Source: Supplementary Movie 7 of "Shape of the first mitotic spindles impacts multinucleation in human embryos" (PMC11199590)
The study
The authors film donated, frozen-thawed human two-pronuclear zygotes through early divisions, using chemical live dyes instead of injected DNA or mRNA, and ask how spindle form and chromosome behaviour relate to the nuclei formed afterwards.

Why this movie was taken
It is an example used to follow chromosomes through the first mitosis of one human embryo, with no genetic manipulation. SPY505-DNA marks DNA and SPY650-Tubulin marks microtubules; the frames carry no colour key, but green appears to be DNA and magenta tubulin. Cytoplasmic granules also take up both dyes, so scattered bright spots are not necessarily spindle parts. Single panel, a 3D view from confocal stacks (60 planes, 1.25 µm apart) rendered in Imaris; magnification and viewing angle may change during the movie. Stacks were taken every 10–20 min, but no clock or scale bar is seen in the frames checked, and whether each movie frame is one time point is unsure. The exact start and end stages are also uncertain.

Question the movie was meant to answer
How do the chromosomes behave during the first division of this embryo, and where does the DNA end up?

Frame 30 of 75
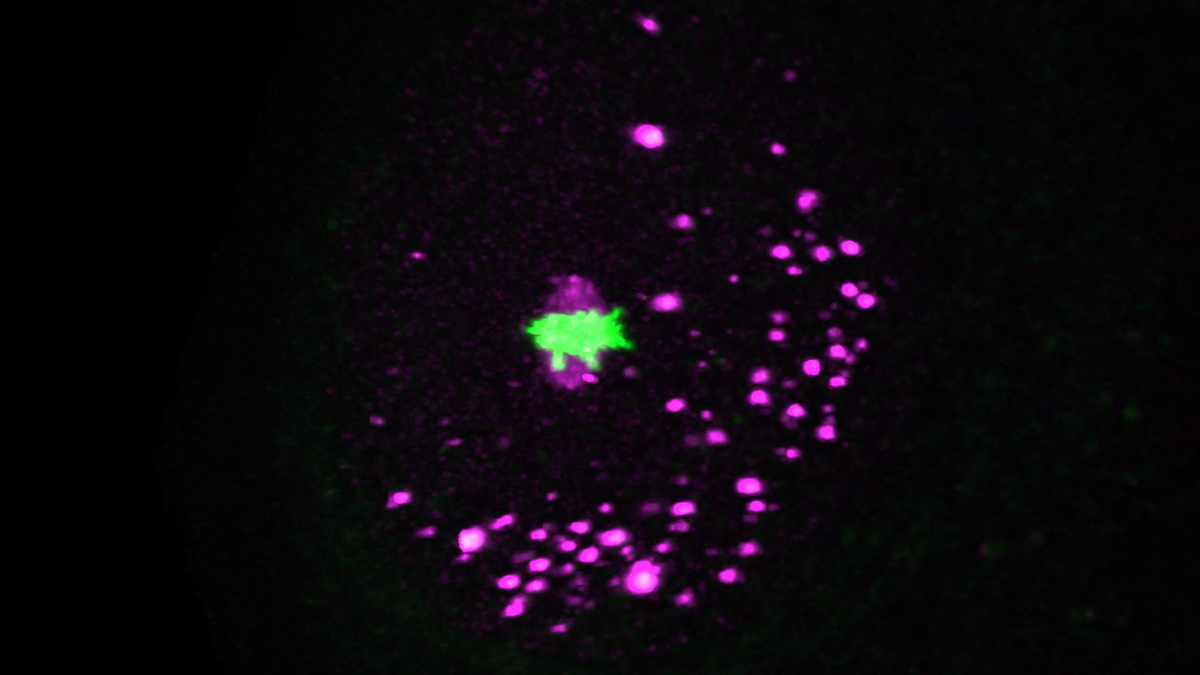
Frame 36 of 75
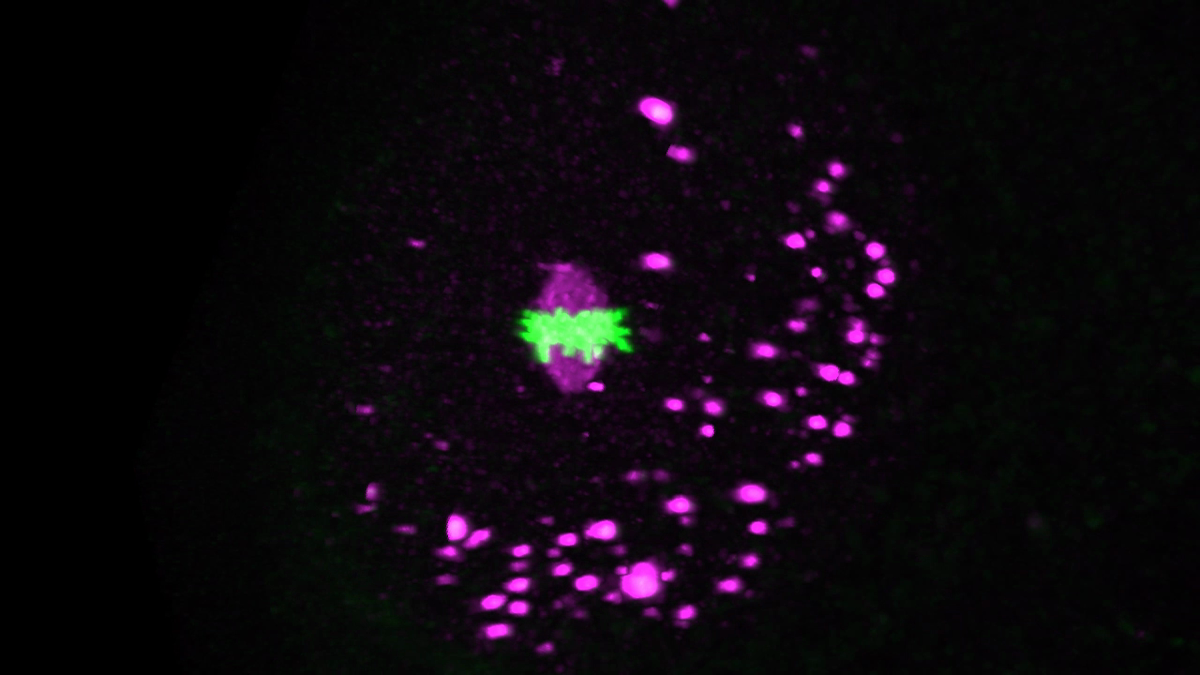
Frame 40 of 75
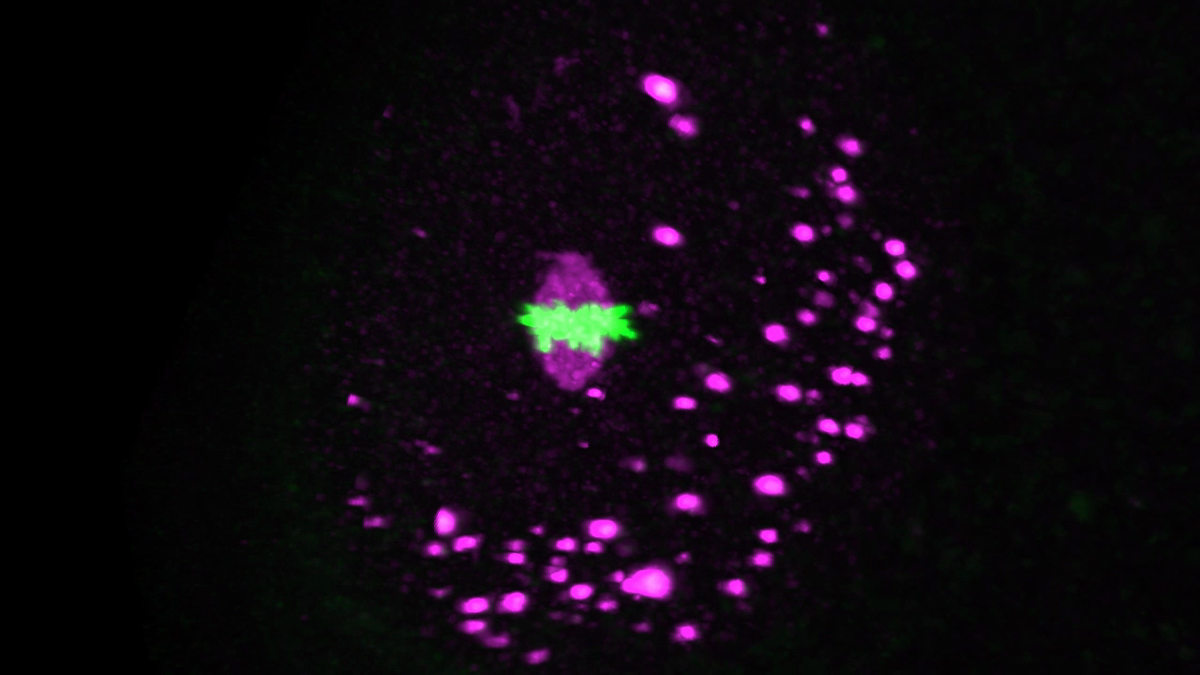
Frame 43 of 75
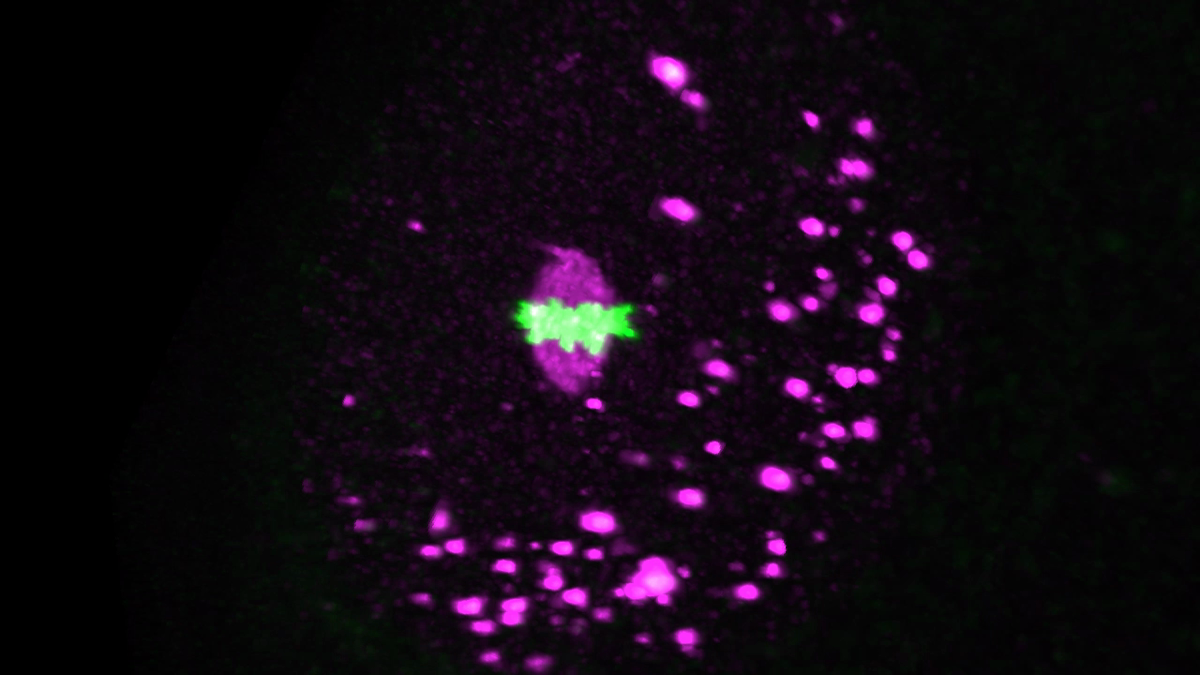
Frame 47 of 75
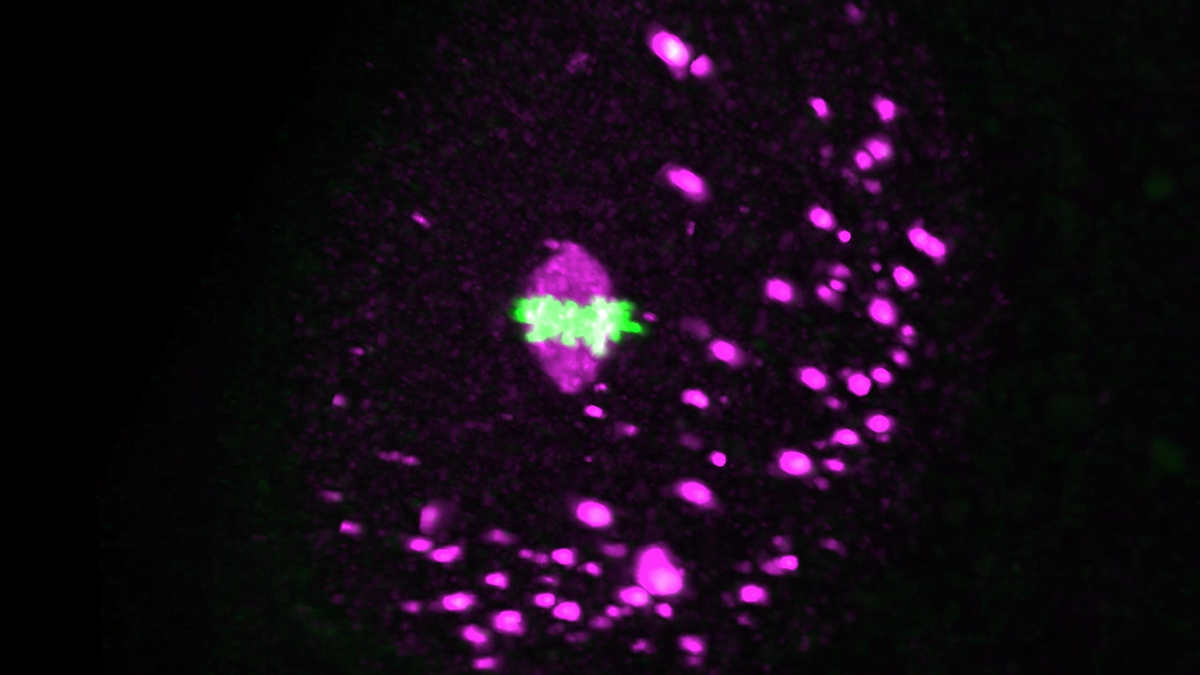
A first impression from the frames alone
A persistent tubulin structure marks one pole only, from metaphase to telophase; a sperm-tail axoneme or unequal centrosome is possible. Seen: the same pole carries a slanting wisp in about frames 28-47, a bright tip at 50-55, and a short rod-like tuft at 61-73 that travels with its nucleus and is a small spot by 75. The opposite pole shows no comparable structure even as the half-spindle signal fades. The notes explain these one at a time (loose focusing, granule, pole remnant), but they could be one lasting object. Established: the human sperm brings centrioles and an axoneme, and axonemal microtubules are very stable. Inference: resistance to anaphase disassembly and one-sidedness would fit an axoneme remnant or an older, stronger centrosome. A dye-loaded granule stuck to the pole remains a plain alternative.

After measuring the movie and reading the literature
Sperm tail stays on one spindle pole
In this one dividing human embryo a small tubulin-bright rod sits on one spindle pole and then beside one daughter nucleus, most likely the remnant of the sperm tail that the authors already report on spindle poles in their zygotes.

What cannot be tested comes first. No axoneme or centriole stain and no raw stack exists for this embryo, and the colour test that should separate granules from microtubules fails in this rendering, because rod and granules share the same green/red floor. The identity below is therefore an inference.

What is seen is real. In metaphase the upper spindle tip is pulled sideways in four consecutive stacks, frames 36-47, while the lower tip stays centred in three of them. As the half-spindle dissolves, an object remains on the outer face of the upper chromosome set in 7 of 7 sampled stacks, at 8-17 times local noise. It is rod-like in 5 of 7: only 0-2 of 46-66 other magenta objects per frame are as elongated. In the other two, frames 61 and 75, it is no longer than many granules. The opposite pole is nearly empty at frames 61-68 (308 against 0 bright pixels at frame 66), but granules spoil that comparison at 71 and reverse it at 73. Between frames 50 and 57 the sideways shift vanishes, so calling wisp and rod a single object is likely, not shown.

Other movies point to a sperm tail. A one-sided rod or filament appears in 5 of 5 opened: a long curved filament in Movie 4, a spike in Movie 5, a rod in Movie 1, a weak bar in Movie 3, and a thin rod in Movie 8, which looks like this embryo later and so is not independent. The supplement shows an evident filament in about 14 of 31 printed spindles; in the rest I cannot see one in that single view. A granule remains possible at about 8%. Whether the two centrosomes differ is untested.

The paper already reports the biology: in all imaged zygotes the sperm tail was attached to the spindle poles. It is arrowed in Figs 1 and 3, masked out of spindle measurements, and used to score which pole defocuses. Supplementary Fig. 5a shows this embryo with the rod unlabelled, since that panel is about the lagging chromosome. Earlier work describes the axoneme at one spindle pole in human zygotes and shows it in bovine ones.

Little is left as new: in this one embryo the remnant is short and goes to the cell without the micronucleus. Length variation is already visible in the supplement, and one embryo proves no link. Verdict: observation confirmed, sperm-tail reading well supported (about 88%), already in the source paper.

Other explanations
(1) Dye-loaded granule(s) stuck to the pole, about 8%. For: colour identical, object compact in f61 and f75 (37 of 46 objects as elongated), and the tip blob at f50-54 looks granular. Against: 0-2 of 46-66 other objects match its elongation in f63-73. (2) Stronger or older centrosome, or residual pole microtubules without a tail, about 3%: would not readily give a discrete rod beside an interphase nucleus; centrosome inequality itself is untestable with tubulin dye. Supplementary Fig. 6 shows gamma-tubulin spots at both poles in a different anaphase zygote. (3) Metaphase wisp and later rod are different objects, about 25% and compatible with a tail being one of them. (4) Rendering artefact, about 1%: survives several changes of stack, zoom and angle. The 12-to-55 degree turn is relative to the image; a change of viewing angle could contribute, so I no longer use it as evidence of tethering.

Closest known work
Nearest: PMC11199590, the source (opened): same object, same series; only its labelling in this movie and its stack-by-stack course are left. PMC5992222 (opened): states from earlier work that in human zygotes the sperm axoneme associates with one spindle pole, and shows in bovine metaphase a centriole pair at the axoneme-bearing pole; fixed cells. PMC8563290 (opened): acetylated-tubulin flagellum beside one pole as proof of monospermy; bovine, fixed. PMC10177215 (not opened; abstract): bovine proximal centriole lost by the end of first cleavage; about centrioles, not tail.

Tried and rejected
Colour test for granules: no discrimination. Opposite-pole band at f71 and f73: granule contamination, and f73 goes against one-sidedness if taken at face value. Elongation test: fails at f61 and f75. Tip-shift test: fails at f50-54. Rotation as evidence of tethering: dropped, view angle not controlled. Automatic zygote diameter in Movie 4: segmentation failed, so 40 µm is a hand estimate assuming a zygote about 110 µm wide. Cannot be run: axoneme or centriole staining, raw-stack tracing.

